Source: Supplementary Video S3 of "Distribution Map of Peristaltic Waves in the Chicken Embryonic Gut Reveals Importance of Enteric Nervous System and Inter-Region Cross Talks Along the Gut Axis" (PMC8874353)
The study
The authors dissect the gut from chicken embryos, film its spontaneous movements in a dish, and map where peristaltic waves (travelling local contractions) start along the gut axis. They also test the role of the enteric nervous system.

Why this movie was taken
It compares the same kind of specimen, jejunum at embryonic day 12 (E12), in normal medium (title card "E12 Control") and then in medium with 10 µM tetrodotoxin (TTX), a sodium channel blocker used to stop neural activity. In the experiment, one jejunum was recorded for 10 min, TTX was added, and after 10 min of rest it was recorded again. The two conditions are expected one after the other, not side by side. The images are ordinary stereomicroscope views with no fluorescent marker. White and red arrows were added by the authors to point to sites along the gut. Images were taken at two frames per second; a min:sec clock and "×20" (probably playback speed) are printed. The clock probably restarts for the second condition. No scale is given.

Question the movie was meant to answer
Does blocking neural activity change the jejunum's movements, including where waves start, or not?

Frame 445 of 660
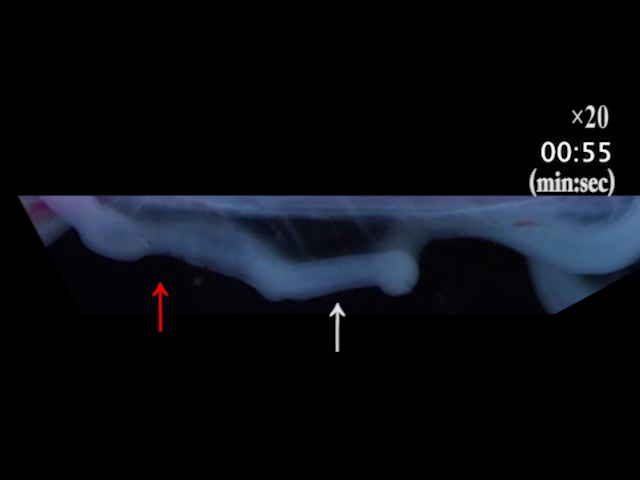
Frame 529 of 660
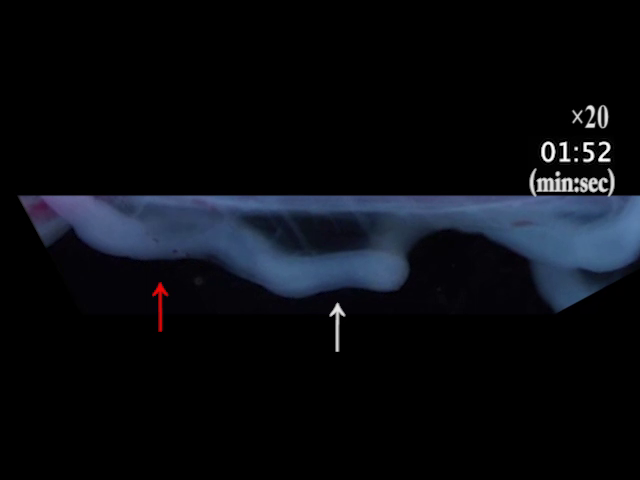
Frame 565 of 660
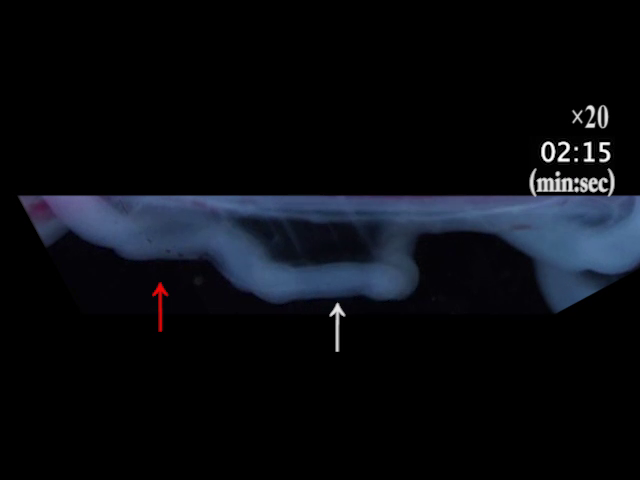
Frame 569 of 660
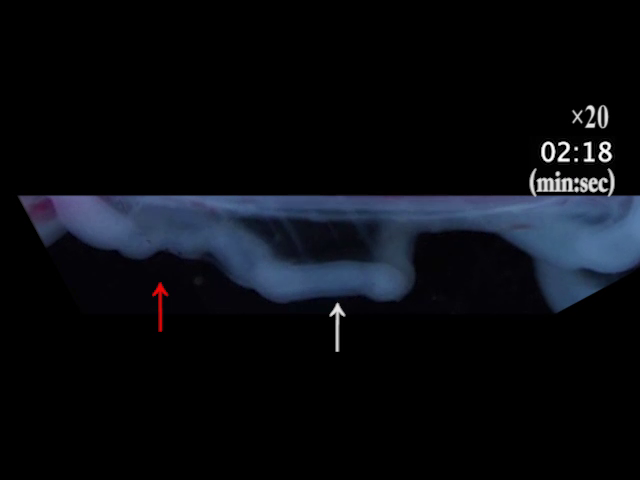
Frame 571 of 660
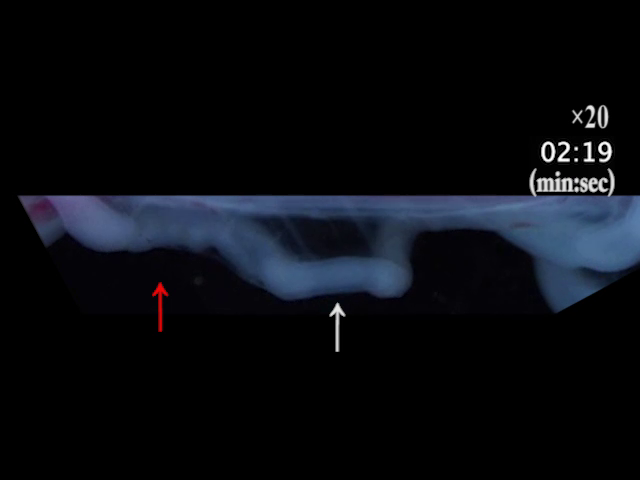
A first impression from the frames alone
The wave collision point moves toward the new origin cycle by cycle, as if a faster neighbour is about to capture it. From the note timings, red-arrow contractions start near 00:08, 00:52, 01:35, 02:17 and 02:57. The trapped bulb or merger with the far-end ring is seen near 00:22, 01:00, 01:38, 02:18-02:19 and just after 02:57. The delay from local start to meeting therefore shrinks from roughly 14 s to 8, 3, 1-2 and about 0 s. Early bulbs lie well outside the arrow, while the late meeting is next to it. Far-end meetings recur about every 38-40 s and red starts about every 40-44 s, so the far-end train is probably slightly faster. In coupled excitable tissue a faster source is expected to invade and suppress a slower one. By this inference the new origin may be a passing state set by competition between sources and not a fixed pacemaker. Timing errors of a few seconds, and frames about 12 s apart on these sheets, limit confidence.

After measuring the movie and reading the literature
Faster gut wave source silences slower neighbour
In one chick embryo gut treated with a nerve blocker, waves from a quicker neighbouring source met those of a slower source closer to it on each of five cycles, and on the fifth they reached its site, where no local wave start was seen.

The test that would prove cause, isolating the slow site or stopping the fast one, cannot be run on these files. A weaker test was run and did not support the rule: before the drug, the faster right-hand source did not steadily gain ground, though the true meeting place there lies in an unmapped stretch.

The embryonic gut has several sites that rhythmically start contractions. Each start sends a ring both ways, and meeting rings cancel (PMC5319669). After tetrodotoxin, the authors mark a new start site with a red arrow. The first reader thought a faster neighbour was about to take it over.

In this one gut the pixels agree. The red site fires at about 12, 56, 98 and 138 s, every 42 s; its left neighbour sends a ring every 31 s. The swelling trapped between them collapses about 15, 8, 4 and 1 s after the local start, and moves from 66 px to 57, 45, 23 and about 0 px from the arrow: five of five meetings closer. One tracking threshold breaks this order once. Wall specks stay near the arrow, so the gut is not simply sliding. A local ring shows at the arrow in four of four earlier cycles and not in the fifth, when rings arrive from both sides. A jerk of the segment at 179 s could hide a weak one.

One missed beat is thin, but the paper's own map extends it. The movie fits the map at about 376 s; the matching column has seven starts, then none for the last 85 s, about two periods. The match is inferred from dots read by eye, and its spacings are uneven. Nerve-ablated Video 2 gives one further, weaker example.

Rate competition explains this best: the quicker source gains each cycle until its rings arrive first. Resetting of the slow site's clock is inferred. Random firing with a refractory period remains a real rival.

The source paper plots the passing origin but, in the passages read, does not discuss it; its TTX summary figure gives no periods of single sources. A published commentary already notes drift in this figure and simulates vanishing origins. A later caecum study shows that faster sites reset and silence slower ones. What is left is one measured approach to capture in one jejunum in TTX. Whether TTX acts through relative rates is untested, and origin number in four TTX guts is like control. Rate maps of all four would be the next test.

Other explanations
1. Stochastic nucleation with a refractory period, no fixed clocks (model in PMC9465477): about 22%. For: predicts drifting and vanishing origins; uneven map spacings and the non-steady control trend fit it. Against: within the clip, two steady and different periods and a steady phase gain. The two accounts overlap, since refractoriness may itself be the clock.
2. The slow site was failing by itself (run-down or TTX), invasion the consequence: about 5%. Against: intervals shortened (44, 42, 40 s) before it stopped.
3. Mechanical artefact or drift: under 3% for the trend. Against: specks stay near the arrow while the bulb moves 66 px. The snap could still mask a weak fifth contraction.
4. Specific to nerve blockade: not supported; origins also start and stop in untreated guts in Fig. S3.

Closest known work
Nearest: PMC11903454 (opened as passages), chick caecum: a site with a faster rhythm sends waves that reset slower neighbours and suppress them ('macroscopic lateral inhibition', entrainment), shown with interrupted and isolated fragments. Same principle. Different: caecum not jejunum; in the passages read, no TTX and no cycle-by-cycle movement of the collision point.
PMC9465477 (opened whole), commentary on the source paper: colliding waves annihilate; simulated origins drift and can disappear; it notes continuous drift in this same Fig. 5B before and after TTX and argues it is myogenic; it simulates invasion by an added rostral pacemaker. Different: simulation and remark, no periods of two sources measured.
PMC5319669 (opened as passages): chick gut E5-E9, annihilation and nucleation, TTX-insensitive motility.
PMC5775268, PMC4740389 (abstract openings only): entrainment models in adult gut.
Left as new: one measured approach to capture, cycle by cycle, in one E12 jejunum in TTX.

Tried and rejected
Midline-intensity maps alone were too ambiguous near the arrow, so lower-edge displacement and local-notch maps were used. Automatic peaks at x=260-350 in TTX mixed snaps with rings, and automatic tracking of the right train in TTX was erratic, so its period and advance are read from the map. Matching the red site to the four-dot column in a check was rejected because its spacing (about 26-33 s by eye) does not fit 40-44 s. The control half as a test of 'the faster source gains ground' was run and did not support it. Video 2's x≈275 origin was too cluttered to score; its upper-edge map also follows whole-gut movement.

